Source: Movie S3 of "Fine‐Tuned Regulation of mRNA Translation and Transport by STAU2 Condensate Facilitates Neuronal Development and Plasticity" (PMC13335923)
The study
The authors study how STAU2 assembles into granules with its target mRNAs, and what this does to mRNA transport and translation in neurons. Part of the work uses purified protein in a test tube, without cells.

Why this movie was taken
It is part of the tests of which forces hold STAU2 droplets together. Recombinant human STAU2 made in E. coli (10 µM in the matching figure) was allowed to form droplets, and then a reagent was added. By the order in the text this is 1,6-hexanediol (50% w/v buffer), used to interfere with hydrophobic interactions; the companion movie would be high salt (1 M NaCl). The file has no descriptive caption, so the reagent, and full-length STAU2 rather than its RBD2 fragment, are not certain. Single-panel differential interference contrast (DIC) image, no fluorescent marker. The printed clock runs from 00:00 to 01:30 (apparently min:s), 19 frames, about 5 s apart. Scale bar probably 10 µm, as in the matching figure.

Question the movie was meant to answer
Do preformed STAU2 droplets change after the reagent is added, and if so, how and how quickly?

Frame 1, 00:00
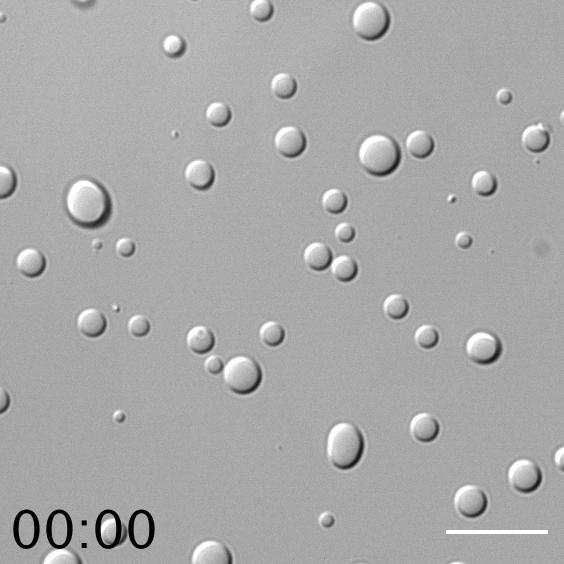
Purified STAU2 has condensed here into protein-dense droplets that exchange molecules with a dilute protein solution around them. There are no cells, and no RNA is mentioned, so contacts between STAU2 molecules probably hold the droplets together. In neurons, STAU2 binds structured parts of target mRNAs through its double-stranded RNA-binding domains and helps carry them in transport granules; these droplets isolate the protein's own contribution to assembly.

The dense phase is well developed: dozens of separate droplets, mostly about 2-4 µm across if the bar is 10 µm, stand out in DIC because concentrated protein refracts light more than the surrounding solution. Their smooth, round outlines suggest surface tension acting on a liquid-like material. One oval droplet is probably a fusion that has not finished rounding up, although pinning to the glass could also hold that shape. Some neighbours touch without having merged, which a single frame cannot explain.

The added reagent, probably 1,6-hexanediol, weakens hydrophobic contacts. If these are essential, the droplets should shrink or dissolve; if charge or other contacts suffice, they should persist. High salt would instead screen charges. At clock zero I see no clear sign of dissolution, so this frame serves as the baseline, although when the reagent arrived is unknown.

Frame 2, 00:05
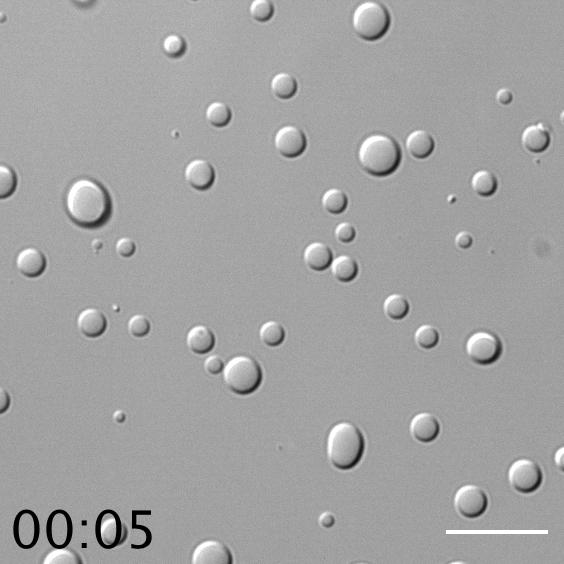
The STAU2 droplets did not visibly change over these 5 s. Even the smallest ones, which should vanish first in a dissolving population because they have the most surface for their volume, keep their size and contrast, so there is no sign yet of net protein loss from the dense phase. Either the reagent has not reached this area, or the contacts holding STAU2 together have so far withstood it; this interval cannot separate the two.

The droplets also hold their positions, with even the small ones barely jittering, so most have probably settled and stuck to the glass. The oval droplet has not become rounder. A freely suspended, runny droplet of this size would usually relax within seconds, so this one is probably pinned to the glass or made of viscous material. The touching neighbours remain separate, which adhesion or slow fusion could explain.

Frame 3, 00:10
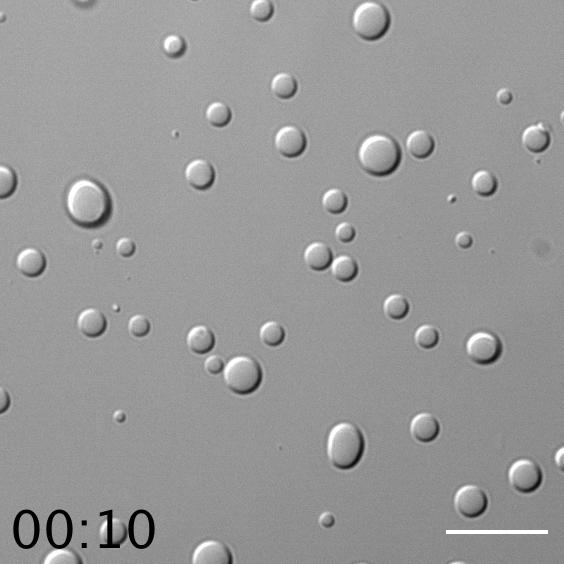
The STAU2 droplets still hold their protein: over these 5 s, large and small ones alike keep their diameter and crisp edges, and none has disappeared, fused or moved noticeably. The balance between dense and dilute STAU2 has therefore not visibly shifted, although molecules may still be exchanging across the droplet surfaces. The oval droplet remains just as elongated, which fits pinning or slow, viscous relaxation but does not separate them.

The surrounding solution has become slightly and unevenly darker. This is probably a change in the light path, perhaps a pipette or added liquid disturbing the sample surface above, rather than protein leaving the droplets, because their own relief is unchanged. If so, the reagent may be arriving only about now and would still have to mix or diffuse down to the glass. The stability so far is thus better treated as baseline than as evidence that STAU2 contacts resist it.

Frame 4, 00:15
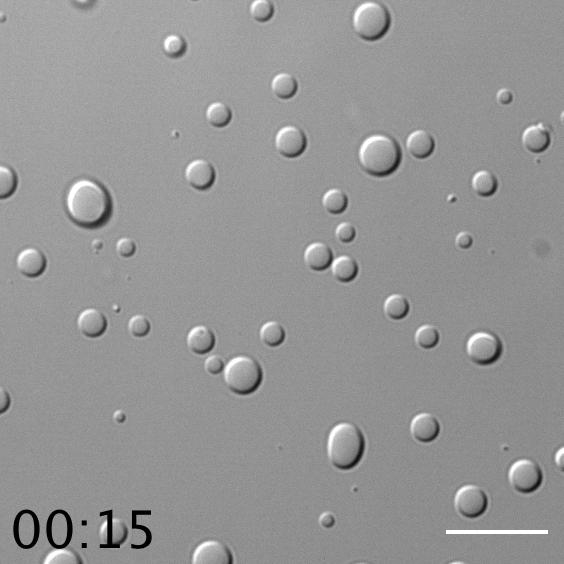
The settled STAU2 droplets are still intact: from the largest to the smallest, they keep smooth, sharp outlines and their positions, and the oval one has not visibly rounded. Their edge relief is roughly 8% below that at 00:00, but the whole field is also about 12% darker, so this cannot yet be read as net loss of protein from the dense phase.

What changes is in the solution around them. Two tiny specks have appeared near the oval droplet and the lower group on its right, and faint, blurred patches show out of focus elsewhere. The speck on a mid-sized droplet left of centre is not an arrival: it has been there since 00:00, so that droplet already carried an inclusion or attached particle. The new specks are probably small droplets or particles carried into the focal plane by liquid moving above, as expected if reagent was just added. New condensation of STAU2 from the dilute phase is possible, but the neighbouring droplets show no clear growth, and a single frame cannot tell arrival from formation. That the settled droplets stay put while small material moves in supports their adhesion to the glass. Whether reagent has reached them at full strength remains unknown.

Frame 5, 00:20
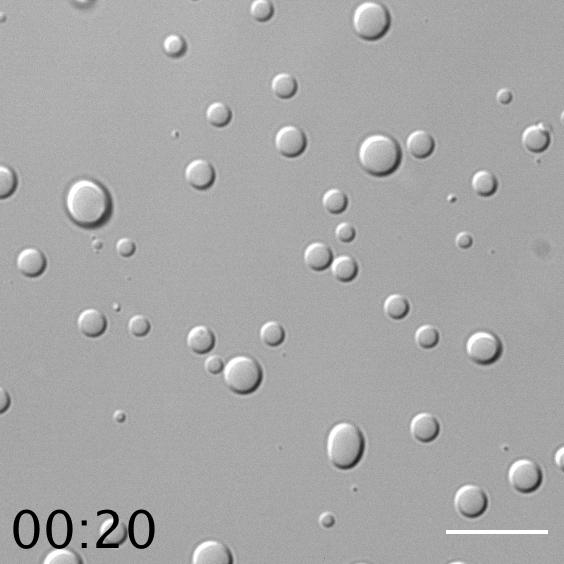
The STAU2 droplets may be starting to respond. The field has brightened back to about its level at 00:00, yet the relief of the droplet edges is about 10% weaker than then, in small and large droplets and in all parts of the field. Nothing has shrunk or disappeared: outlines stay smooth, the oval droplet stays elongated and the touching pairs remain unmerged. Weaker relief means a smaller refractive difference across the droplet surface or a flatter droplet. Reagent raising the index of the solution, solvent entering and diluting the dense phase, or spreading on the glass could each do this. The brightening itself is a change in illumination, probably as whatever disturbed the light path above moves away.

The specks that appeared by 00:15 near the oval droplet and the lower right group are still in the same places and have not grown, and others have landed, one beside a small droplet below the large left-hand one. A free particle that small would usually diffuse several micrometres in 5 s in watery buffer, so the stationary ones have probably stuck to the glass. This favours arrival and settling over continuing growth from dilute STAU2, though their composition is unknown.

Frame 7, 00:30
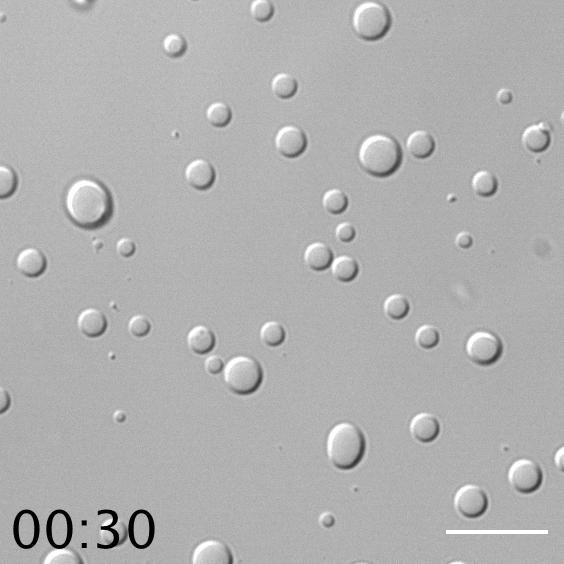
The STAU2 droplets are changing gradually although they still look smooth. By 00:30 their edge relief has fallen about 20% from 00:00, at nearly the same rate in droplets of all sizes and slightly later at the lower right, while illumination is no dimmer and stuck specks remain sharp. None shrinks: most widen by only about 1%, the largest left-hand one by about 5%, and the oval droplet broadens about 4% without shortening. This fits reagent already reaching the glass, with solvent entering and diluting the dense phase, the solution's refractive index rising, or both. Slow spreading on the glass could contribute, but would not easily give the same fractional fall in droplets of all sizes. The touching pair near the middle has not merged.

Small material is still reaching the glass. By 00:25 a new speck appears below the two droplets at the left, already full-sized, and it remains there without growing through 00:30, which favours settling over fresh condensation of STAU2. A second speck, between those droplets, shifts by about 0.3 µm, so it is probably only loosely attached. An out-of-focus patch seems to travel at roughly 1 µm/s, so liquid above the settled droplets is still moving and could be delivering the reagent.

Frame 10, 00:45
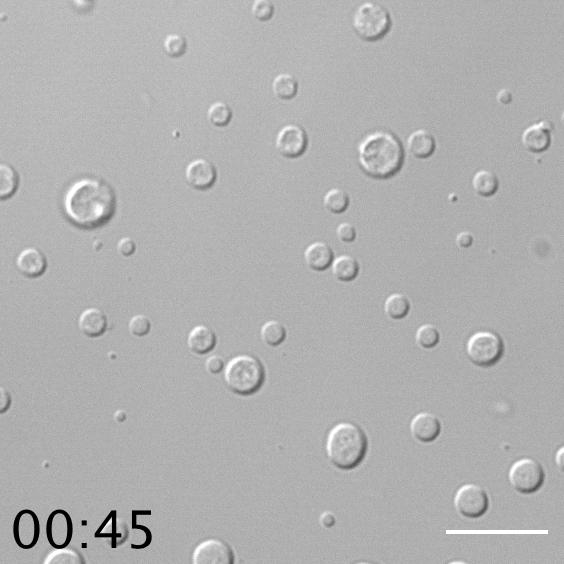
The STAU2 droplets' uniform dense phase now breaks up internally, after the gradual loss of edge relief seen earlier. Several upper droplets and the large left-hand one turn mottled by 00:40, when upper relief is down to about two-thirds of the start; by 00:45 the oval and most mid-sized ones have followed, while the lower right group stays almost smooth and keeps more relief. The order fits reagent concentration rising gradually at the glass, several seconds later at the lower right, with breakup once local exposure is high enough.

The largest droplets widen, the left-hand one by about 10% by 00:40, and none shrinks markedly. Reagent and solvent are therefore probably entering and loosening STAU2 contacts throughout the interior rather than stripping protein from the surface. The oval droplet broadens without shortening, so swelling explains its shape as well as rounding does. Concentrated hexanediol would also raise the solution's refractive index and lower contrast, but that alone would not explain a mottled interior. High salt could produce a similar response.

The bright spot in the left-hand droplet is different: it grows out of a small bump at the rim, already faint by 00:30, and its shading has the same sense as the droplets' own. It is therefore probably a compact, denser inclusion or an attached particle, not a protein-poor pocket.

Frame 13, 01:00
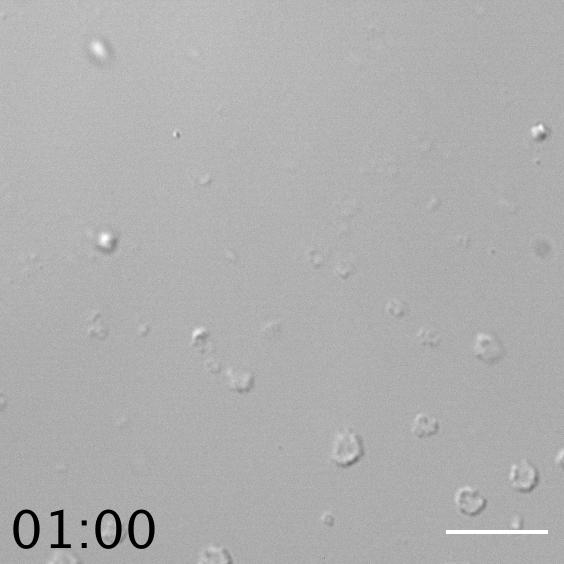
The STAU2 dense phase is now dissolving, so the contacts that held it together are failing. By 00:50 the lower right droplets turn mottled too; by 00:55 upper droplets become ragged, and by 01:00 most leave only faint traces, while the lower right group persists as broken rings with about a fifth of its starting relief. Large upper droplets vanish before small lower ones, and the loss of relief runs about 8 s later toward the lower edge, so local reagent exposure, more than droplet size, probably sets the timing.

Fragmented interiors and lost round outlines support loosening throughout each droplet, with surface tension no longer restoring its shape. Index matching could add to the fading but would not break up the outlines, and a sharp speck on the glass argues against focus loss.

The left-hand droplet's bright spot outlasts it and moves about 2.5 µm between 00:55 and 01:00, which supports a separate resistant inclusion. Compact bodies also remain where a knobbed droplet near the right edge and a speckled mid-sized one left of centre dissolve; both features were there at 00:00, so these bodies probably predate the treatment. Rapid dissolution fits hexanediol disrupting hydrophobic contacts, but high salt or dilution could also contribute.

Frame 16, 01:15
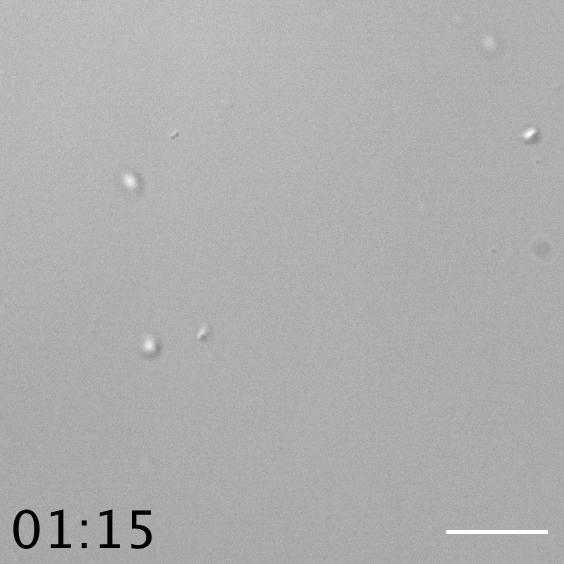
The STAU2 dense phase has now disappeared to the limit of DIC. By 01:05 the lower right droplets have gone from broken rings to faint traces, and by 01:10 these too are gone. They take about 20 s from mottling to loss, much like the upper droplets some 10 s earlier, which supports similar local dissolution started by staggered reagent arrival.

The last traces sit about 1-2 µm from where their droplets were, shifted the way the drifting particles move, so they probably loosened from the glass. Flow may have helped disperse them, but they faded too close by for intact droplets to have washed out. STAU2 has probably dispersed into molecules or clusters too small to see.

The left-hand bright spot now drifts alongside another particle at roughly 0.7-1 µm/s, so it may be a released resistant aggregate or a foreign particle. A remnant near the centre stays and changes shape or orientation. Hydrophobic contacts remain the likely target, but salt or dilution is not excluded.

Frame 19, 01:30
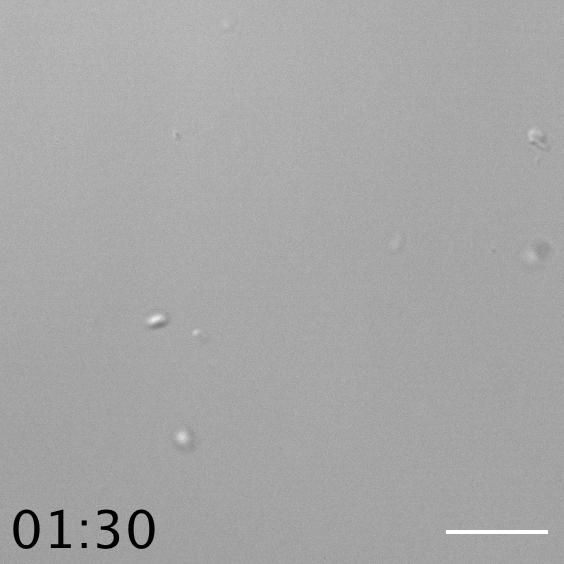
The STAU2 dense phase stays dissolved: over these 15 s no droplet reappears, and solution fills the places they occupied. Whatever the reagent changed, STAU2 apparently remains below the concentration needed to condense under these conditions. Small specks still visible at the glass make focus loss an unlikely cause.

The leftover particles behave differently from liquid droplets. One on the left is elongated and tumbles as it drifts at about 0.8-1.2 µm/s without clear shrinkage; several others travel the same general way, so liquid is still flowing. A particle near the right edge stays anchored while its compact outline becomes ragged and loses relief, by rotation, bending, partial loosening or slow dissolution. The anchored remnant left of centre also becomes fainter. These may be solid-like STAU2 aggregates or foreign material, and they need not all be fully resistant.

Overall, preformed droplets do respond: edge relief is weaker by about 00:20, interiors turn mottled from about 00:40, each region clears in roughly 20 s after that, and the field is empty of droplets by 01:10. If the reagent was hexanediol, this supports hydrophobic contacts. Without a buffer-only control, dilution or solvent effects remain possible, and reversibility was not tested.

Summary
Purified STAU2 forms protein-dense droplets without cells, held together by contacts between its own molecules (no RNA is mentioned). In neurons, STAU2 carries target mRNAs in granules; this assay isolates the protein's contribution.

The droplets keep smooth outlines through 00:30, but they are already responding: edge relief is down about 10% by 00:20 and 20% by 00:30 in droplets of all sizes, the largest left-hand one widens by about 5%, and none shrinks. From about 00:40 the dense phase breaks up: upper and left droplets turn mottled first, and the lower right group follows by 00:50. At 01:00 most upper droplets are faint traces and the lower right ones are ragged rings. By 01:10 none remain, and none returns by 01:30.

Each region clears about 20 s after mottling starts, with the lower edge lagging by roughly 8 s. This fits reagent concentration rising gradually at the glass, slightly later at one side. Reagent probably enters and weakens contacts throughout each droplet until STAU2 disperses into molecules or clusters too small for DIC. A few resistant particles remain, some drifting in the flow.

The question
Yes, preformed droplets change, and the movie shows this clearly: fading relief and slight widening from about 00:20, mottling at 00:40-00:50, fragmentation at 00:55-01:05, and from 01:10 an empty field apart from residual particles. Dissolution is near complete, about 50 s after the first separable loss of relief. The delay from addition is uncertain because arrival at the glass is not marked, and illumination shifts hide small changes before 00:20.

Which force failed is answered only partly. If the reagent was 1,6-hexanediol, the result supports hydrophobic contacts: up to 5% hexanediol did not disperse charge-based model condensates, but it also contacts polar groups, and alkanediols destabilise a folded protein (PMC12084347). The 50% buffer is far stronger, although its final concentration is unknown. The companion Movie S2 shows the same fading, mottling and complete loss, about 10 s later. If that is high salt, both charge and hydrophobic contacts may be needed, as reported for FUS at low salt (PMC7889641); a shared effect such as dilution could also explain both. The files do not identify the reagents. In Movie S1, apparently without added reagent, droplets persist and fuse for over 7 min without mottling, so imaging alone is an unlikely cause, but it is not a buffer-addition control.

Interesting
1. Droplets fade and widen slightly before they fragment internally, instead of shrinking from the surface (00:20-01:00). Reagent may penetrate faster than protein leaves, or the interior may be an uneven network. The early fading could be dilution of the dense phase or a rising refractive index outside. The same pattern in Movie S2 suggests a general mode of STAU2 dissolution or a shared effect of adding liquid. Fairly sure of the pattern, less of the cause. Test: labelled STAU2 imaged confocally with a tracer dye, graded reagent doses and a buffer-only addition.

2. Some resistant particles may predate treatment. The knob on an upper right droplet and the speck on a mid-sized left-of-centre droplet, both present at 00:00, match the positions of compact remnants at 01:00. They could be aged STAU2 aggregates or contaminants that droplets wet. Both lose contrast by 01:30, so they may dissolve slowly or simply turn. Fairly sure of the match, unsure of identity. Test: labelled STAU2, centrifugation before condensation, and fresh versus aged droplets.

3. Touching neighbours do not merge, and the oval droplet only broadens slightly, through 00:30. In Movie S1, two large droplets touch at about 00:15, form a neck only after roughly a minute and are still capsule-shaped minutes later, so slow fusion is enough to explain this. The dense phase may be viscous or partly gel-like, or pinned to glass. Moderately sure of the slowness, unsure of the cause. Test: passivated glass, photobleaching recovery, and optical-tweezer fusion, with and without target RNA.

